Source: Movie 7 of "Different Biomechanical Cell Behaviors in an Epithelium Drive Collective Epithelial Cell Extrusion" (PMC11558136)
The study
The authors mix epithelial cell lines in culture and ask how the level of the polarity protein aPKCi, and mechanical differences between cell populations, affect how the cells arrange themselves. MDCKII cells carry doxycycline-inducible GFP-aPKCi; their partners here are unlabelled wild-type MCF-10A mammary epithelial cells.

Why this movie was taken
It is part of a test of the role of cell proliferation. A monolayer of MCF-10A with 10% MDCKII-GFP-aPKCi cells was treated for 1 h with mitomycin C, which blocks proliferation, and filmed from one day after seeding. This is a single greyscale panel, apparently the GFP channel (a companion movie shows phase contrast): bright signal marks MDCKII-GFP-aPKCi cells, and MCF-10A cells are not labelled. One frame every 10 min; scale bar 100 µm; no clock is printed. The supplement's numbering of the two mitomycin movies is inconsistent, so the treatment is probable, not certain.

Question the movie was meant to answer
When proliferation is blocked, how are the GFP-positive cells distributed in the mixed monolayer, and does this change over time?

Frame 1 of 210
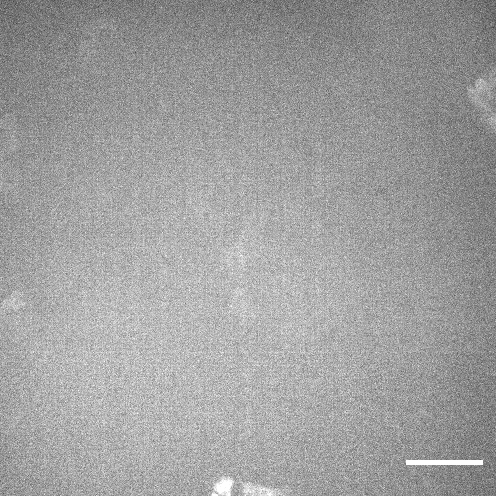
This culture is a mixed epithelial sheet in which MDCKII kidney cells, about one in ten at seeding, share the substrate with MCF-10A mammary cells. MDCKII cells normally join through E-cadherin junctions and tight junctions, while aPKCi, working with Par6 and Par3, helps set up the apical domain and position those junctions. MCF-10A cells are known from other work to be motile and to polarise less completely, so the two populations probably differ in adhesion, contractility and movement. A patch of MDCKII cells could arise because one cell divides and its daughters stay attached, or because separate cells migrate, meet and stick. Mitomycin C crosslinks DNA and, if this is indeed the treated culture, should largely remove the first route.

One day after seeding, the MDCKII cells already live in compact islands rather than scattered singly. The two faint central patches are GFP-positive cells on one flank of an island about 165 µm wide and 185 µm long, whose interior is only just above background here. The companion phase-contrast film of the same field confirms it as a smooth-edged group of roughly 19 granular cells. Smaller islands lie at upper left and at the lower margin, where a compact, strongly GFP-positive cell and a dimmer one are all that shows brightly; more GFP-positive cells enter at the right and left margins. This unevenness probably reflects variable or still-rising doxycycline induction, so GFP alone misses many MDCKII cells. MCF-10A cells fill the apparently empty expanse.

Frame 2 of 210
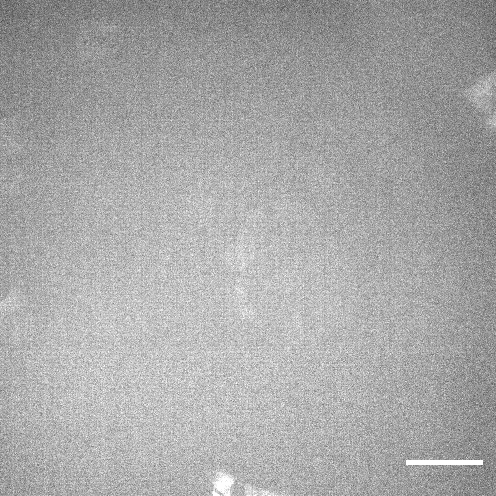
The MDCKII cells are changing shape and shifting slightly within the sheet, without visibly dividing, meeting or separating. In these 10 minutes the cells at the right margin go from a curved strip to a broader wedge with its tip pointing into the field, while those at the left margin draw back toward the edge. At the lower margin the strongly GFP-positive cell moves a few micrometres into the field, and its dimmer neighbour shows less of itself. Because these displacements differ in direction, stage drift alone cannot explain them. Actin-driven protrusion and myosin contraction are the likely causes, although pulling by unseen MCF-10A neighbours could deform the cells too.

The faint central patches persist as two elongated bodies end to end along the flank of the central island, which supports their being edge cells that express more GFP-aPKCi than the island's interior. Their clearer outline is not evidence of rising GFP-aPKCi, since the background brightened too. One interval is too short to show any trend in clustering.

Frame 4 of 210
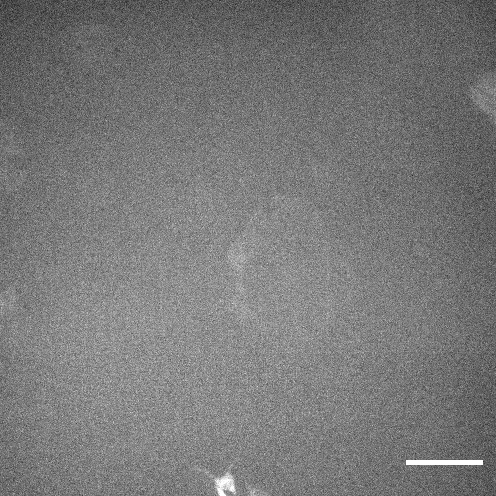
The strongly GFP-positive MDCKII cell at the lower margin changes from a compact body to an angular one with fine processes, a sign that its edges are being actively remodelled among MCF-10A neighbours. Over 20 minutes its leading side first squares into corners, then thin processes roughly 20–30 µm long run from these corners into the sheet, while the body itself hardly advances. Actin-driven protrusion could produce them, but they could also be retraction fibres left as the body contracts, or corners squeezed and pulled between MCF-10A cells. The dimmer neighbour stays beside it.

In the centre, the island's outline comes into view: a faint arc curves away from the upper edge cell and continues round the far side, enclosing a dim interior. The two edge cells are joined by a thin strand, as neighbours stretched along one border would be. The wedge at the right margin blunts slightly. The overall dimming includes the background and does not show loss of GFP-aPKCi. No division or new clustering is visible.

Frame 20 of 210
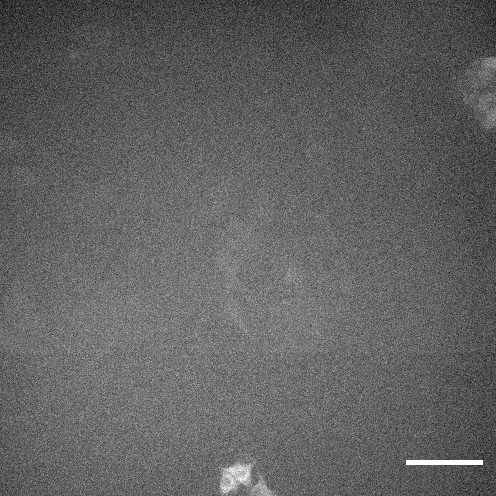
An MDCKII cell in the middle of the central island rounds up for mitosis at the end of this interval: a compact GFP-aPKCi spot about 20 µm across appears there in the last frame, where the companion phase-contrast film shows a rounded, bright-edged cell. If mitomycin C was given, it has not stopped every cell, perhaps because some had already replicated their DNA.

Over these 160 minutes the MDCKII cells at the lower margin pull in their long process and draw together. The process first lengthens to roughly 60 µm, then shortens and disappears in the last hour. Meanwhile at least two strongly GFP-positive bodies become distinguishable and end pressed together, with the dimmer neighbour against them; they are the brighter members of a small island that reaches beyond the edge. Contraction plus E-cadherin adhesion could gather them.

At the right margin, MDCKII cells advance into the sheet as a broad, lobed front with darker regions inside, perhaps nuclei or separate cells, so this too may be the edge of a group.

The edge cells on the central island's flank form a strip about 80–100 µm long, then widen and fade as the border there becomes irregular. Their spreading or moving out of focus is likelier than loss of GFP-aPKCi. Distant groups have not merged.

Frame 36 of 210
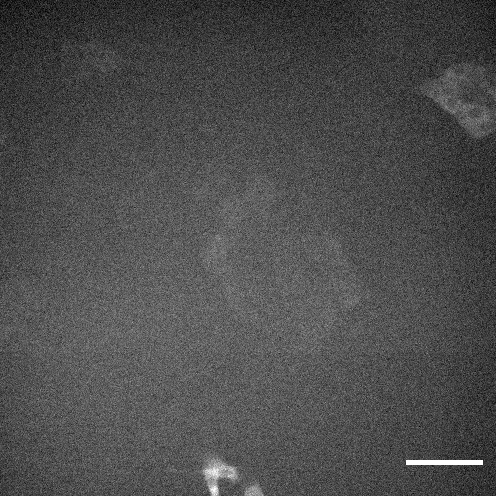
The MDCKII cells at the right margin move into the sheet as a cohesive body. After about 50 minutes with little advance, their front sharpens to a point and travels roughly 50 µm in under two hours, with GFP-aPKCi staying continuous behind it. Coordinated actin-driven crawling would explain this, though MCF-10A flow could carry or stretch the cells.

The compact arrangement at the lower margin does not last: its strongly GFP-positive cells stretch into an arch with thin limbs, and a gap in GFP opens beside the dimmer neighbour. In the companion phase-contrast film, granular MDCKII cells with little GFP occupy this gap, so the group is rearranging rather than coming apart.

In the centre, the island becomes a clear, lobed outline about 205 by 225 µm, with a corner drawn out on its right side. Its central cell completes division early in the interval, the phase film showing two daughters side by side; in GFP the rounded spot simply fades. Cell-sized texture inside, with granular cells filling the whole outline in phase, makes this a continuous island of dim expressers. The upper-left patch is another, smaller island of several cells. Distant groups do not merge.

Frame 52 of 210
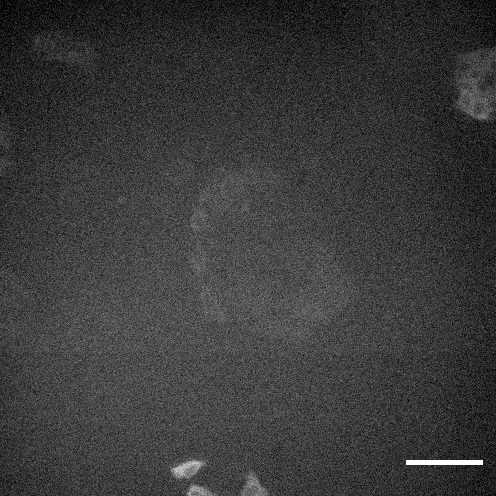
The MDCKII group at the right margin gives up most of the ground it gained. Its pointed front holds for about an hour, then blunts and withdraws roughly 40 µm. Several dark ovals of nuclear size, each rimmed by GFP-aPKCi, support a multicellular group that stays together as it retreats. Loss of front adhesion, myosin contraction or pushing by MCF-10A cells could each explain this.

At the lower margin, the strongly GFP-positive cells first compact, then move apart within their island. A thin link joins them before one becomes a separate spindle about 35 µm away. The space between bright cells holds granular MDCKII cells with almost no GFP in the companion phase-contrast film, so this is neighbour exchange and spreading inside a group, not loss of adhesion. I see no clear mitotic rounding there, but a division is hard to exclude at the edge.

The central island keeps its curved boundary about 210 by 225 µm, its left edge shifting outward by some 15 µm, and its outlined area rises by nearly a fifth. Cells inside spread and change places while remaining one sheet. The upper-left island changes shape and shifts away from the centre; distant groups remain separate.

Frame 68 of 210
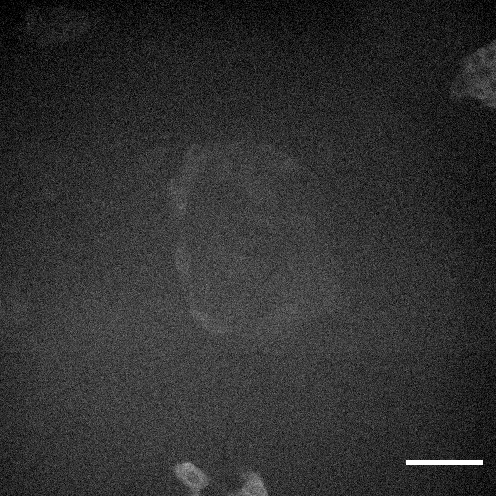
The central MDCKII island spreads: its outlined area grows by roughly 30% as its left and upper boundaries move outward by about 25–30 µm, while its lower right edge draws inward. No island cell visibly divides here, and the companion phase-contrast film shows interior cells flattening into broader shapes, so cell spreading rather than new cells is the likely cause. Internal bands of GFP-aPKCi fit large, overlapping or stretched cells.

The MDCKII group at the right margin advances again while staying together. Its two lobes fill into one pointed wedge, and the tip gains roughly 25–30 µm in the first 80–110 minutes, then gives most of that back. Several nucleus-sized dark ovals outlined by GFP-aPKCi now form a honeycomb, strengthening the case for a coherent multicellular sheet. Its front probably cycles between protrusion and contraction, or is pushed back by MCF-10A cells.

At the lower margin, the separated spindle touches its bright neighbour again. They form a chain, then an oval body with a dark, nucleus-like centre; one cell may have left the field or overlapped the other. Distant groups stay apart.

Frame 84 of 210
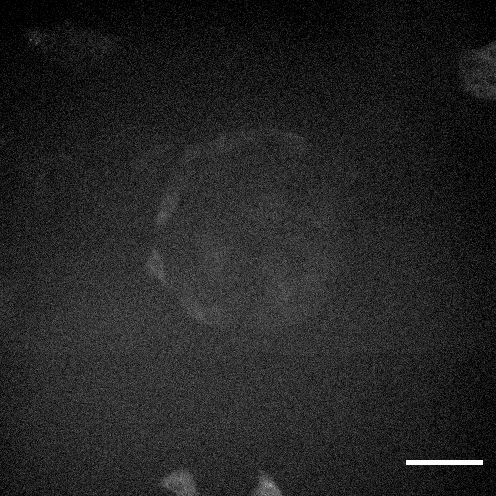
The central MDCKII island becomes rounder and larger, reaching about 260 µm in each direction. Its left boundary moves outward by roughly 30 µm and its upper boundary by 15–20 µm, while the lower right bulge draws in during the first 80 minutes. High tension along the border with MCF-10A cells could round it, with crawling or sheet flow displacing it. Along the left rim, GFP-aPKCi resolves into two or three elongated patches, one ending as an outward point. These are individual edge cells, thin and stretched along the border in the companion phase-contrast film. Dimmer patches inside lie over large granular cells, so the interior is low-expressing MDCKII cells and not MCF-10A cells.

Around the island, MCF-10A cells still divide: the phase film shows one rounding and splitting in two near the end of this interval, so any block of proliferation is incomplete.

At the right margin, the cohesive group blunts into a smooth arc, re-forms a pointed front by about 110 minutes, then blunts again. This repeat supports cycling of the front rather than steady invasion.

The two lower-margin bodies repeatedly change shape and end about 30 µm farther apart. The upper-left island stretches and shifts back toward the centre. I see no MDCKII division and no merging of groups.

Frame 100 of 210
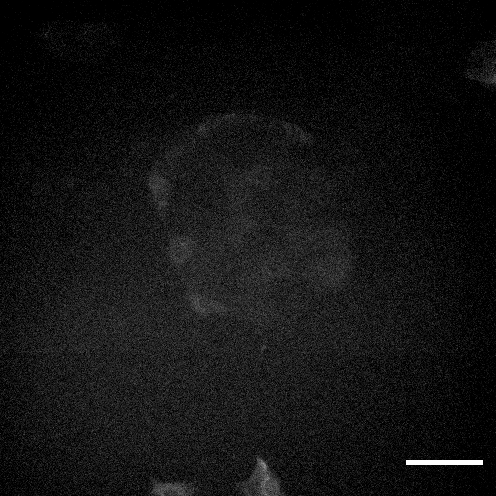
The central MDCKII island now behaves like a sheet with a rearranging edge rather than a smoothly rounding one. The three GFP-positive edge cells on its left rim repeatedly change between elongated and compact, at times showing nucleus-like dark centres. All end farther toward the upper side. The middle one also moves inward by roughly 30 µm, indenting the border, while the upper boundary shifts outward by about 20 µm. Local contraction or MCF-10A pressure could produce the dent. This weakens my earlier idea that border tension was steadily rounding the island.

Cell-sized faint patches appear inside, with a lobe at the lower right, although the background has dimmed. They sit over the large, granular cells that fill the island in the companion phase-contrast film, so they are low-expressing MDCKII cells; those cells are broad and flat, with no sign of a raised dome.

The right-margin group withdraws slightly. At the lower margin, one cell extends a pointed protrusion about 20 µm farther in, while its neighbour draws back and partly re-enters; a wide, nearly GFP-negative MDCKII cell lies between them in phase. I see no clear division or merging of groups.

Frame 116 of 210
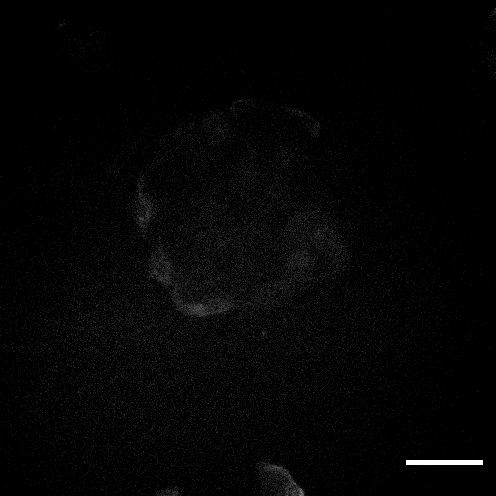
The central MDCKII island reverses the dent in its left border and stretches its edge cells along it. The middle edge cell moves back outward by roughly 25 µm, and within the first hour a thin GFP-aPKCi-positive strand links it to the lower one. These two cells lie end to end, briefly fatten around dark, nucleus-like centres, then the lower one flattens along the border. Adhesion between edge cells and line tension could align them, with actin-driven spreading or relaxed MCF-10A pressure releasing the dent; these causes are guesses. A faint band now runs from the lower cell toward the lower-right lobe, which contracts and re-spreads, so the rim looks more continuous.

The right-margin group first advances by 10–20 µm, then its front retreats by about 35–40 µm over roughly 90 minutes. Its apparent near-disappearance overstates this, because GFP in this dark corner is falling below the display's black level. At the lower margin, one cell blunts its protrusion into a rounded front and shifts sideways while its neighbour retreats. General dimming, including the background, does not show loss of GFP-aPKCi. I see no clear division or merging of groups.

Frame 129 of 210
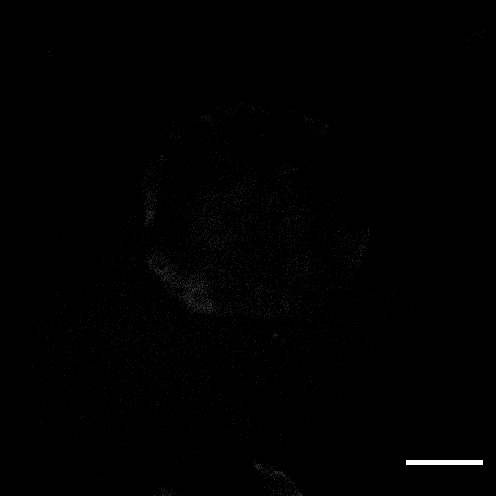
The central MDCKII island becomes rounder again as its lower-right side fills out. The border there, previously cut in between the lower edge cell and the lobe, bulges into a smooth curve within about 70 minutes, with a new GFP-aPKCi-positive patch along it. The lobe's outer edge meanwhile advances by roughly 20–25 µm. Spreading of low-expressing cells, perhaps smoothed by border tension, would explain this; so could relaxed MCF-10A pressure. The island now measures about 280 by 275 µm, and the companion phase-contrast film shows some 20 large, flat cells in it.

At the lower left, the strand between the two edge cells first stays thin and taut. In the last 40 minutes it thickens into one broad band, as if the cells shorten their gap and spread against each other; phase still shows two separate cells with their own nuclei. They stay neighbours, but this is too brief to call a lasting bond.

The right-margin group re-enters by some 30 µm, so its retreat was another reversal. The lower-margin cell narrows from a rounded front to a thin, pointed edge. GFP is now largely below the display's black level, so dimming cannot be read as aPKCi loss: the upper-left island almost vanishes here yet remains intact in phase. I see no clear division or merging of distant groups.

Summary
In this mixed sheet, MDCKII-GFP-aPKCi cells live in separate islands that move and change shape among MCF-10A cells. I followed the GFP to frame 129 (about 21 h); after roughly frame 140 it is below the display's black level. The companion phase-contrast film of the same field shows both cell types.

A central island of about 19 cells is present from the first frame. It measured roughly 165 × 185 µm at the start, 210 × 225 µm at 8.5 h and 280 × 275 µm at 21 h. One of its cells rounded up at about 3 h and divided by 3.5 h. Its border dented at 16.5 h, recovered by 19 h and was rounder by 21 h.

At the lower margin, strongly GFP-positive cells extended and withdrew a long process, gathered, then moved apart inside an island whose other cells carry little GFP. The right-margin group stayed cohesive while its front repeatedly advanced and retreated: in by 6 h, back by 8.5 h, and again later. Dimming, background included, prevents any reading of GFP-aPKCi level.

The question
GFP-positive cells are grouped from the start: the central island, smaller islands at upper left, the lower margin and the right margin, and briefly one at the left margin (frames 1, 52 and 100). Distant groups neither merge nor break up and mix widely (frames 1–129). The central island existed before filming, so the movie cannot show how it assembled.

It expands mainly because its cells become larger. Its area rises about 2.7-fold by 21 h while its nuclei stay near 20. In phase it reaches about 330 × 340 µm by the end, with roughly 18 nuclei. The untreated companion (Movie 3) differs: a few MDCKII cells become a dense domain of many small ones. This fits strongly reduced MDCKII division under mitomycin C, but the block is incomplete: one island cell divides, and several MCF-10A cells divide too. Clusters therefore persist with little proliferation; whether they need it to form remains open. One field per condition limits this.

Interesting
1. The central island's area increases about 1.8-fold between frames 52 and 129, with no division seen in it after 3.5 h. Flattening or growth of cells explains it better than recruitment, since the nuclear count is steady. I am confident of the expansion and fairly sure of the cause, though counts carry an error of a few cells. Nuclear labelling, EdU and confocal volume measurement would test it.

2. GFP-aPKCi signal is about twice the interior level along the island's left rim, but not along its right rim (frames 4, 52 and 100). A few bright cells thus sit at one border; thickness or clonal differences in expression explain this better than a general edge effect. GFP also misses many MDCKII cells, so it under-reports the islands. Confocal sections and a co-expressed cytosolic reference would test this.

3. The right-margin front reverses repeatedly while its group stays whole, and bright cells at the lower margin separate without leaving their island. Pushing by MCF-10A cells or cycles of protrusion and contraction could contribute. I am confident of the reversals, less so of the causes, given losses at the field edge. A wider field with both lines labelled, traction microscopy and myosin inhibition could test this.

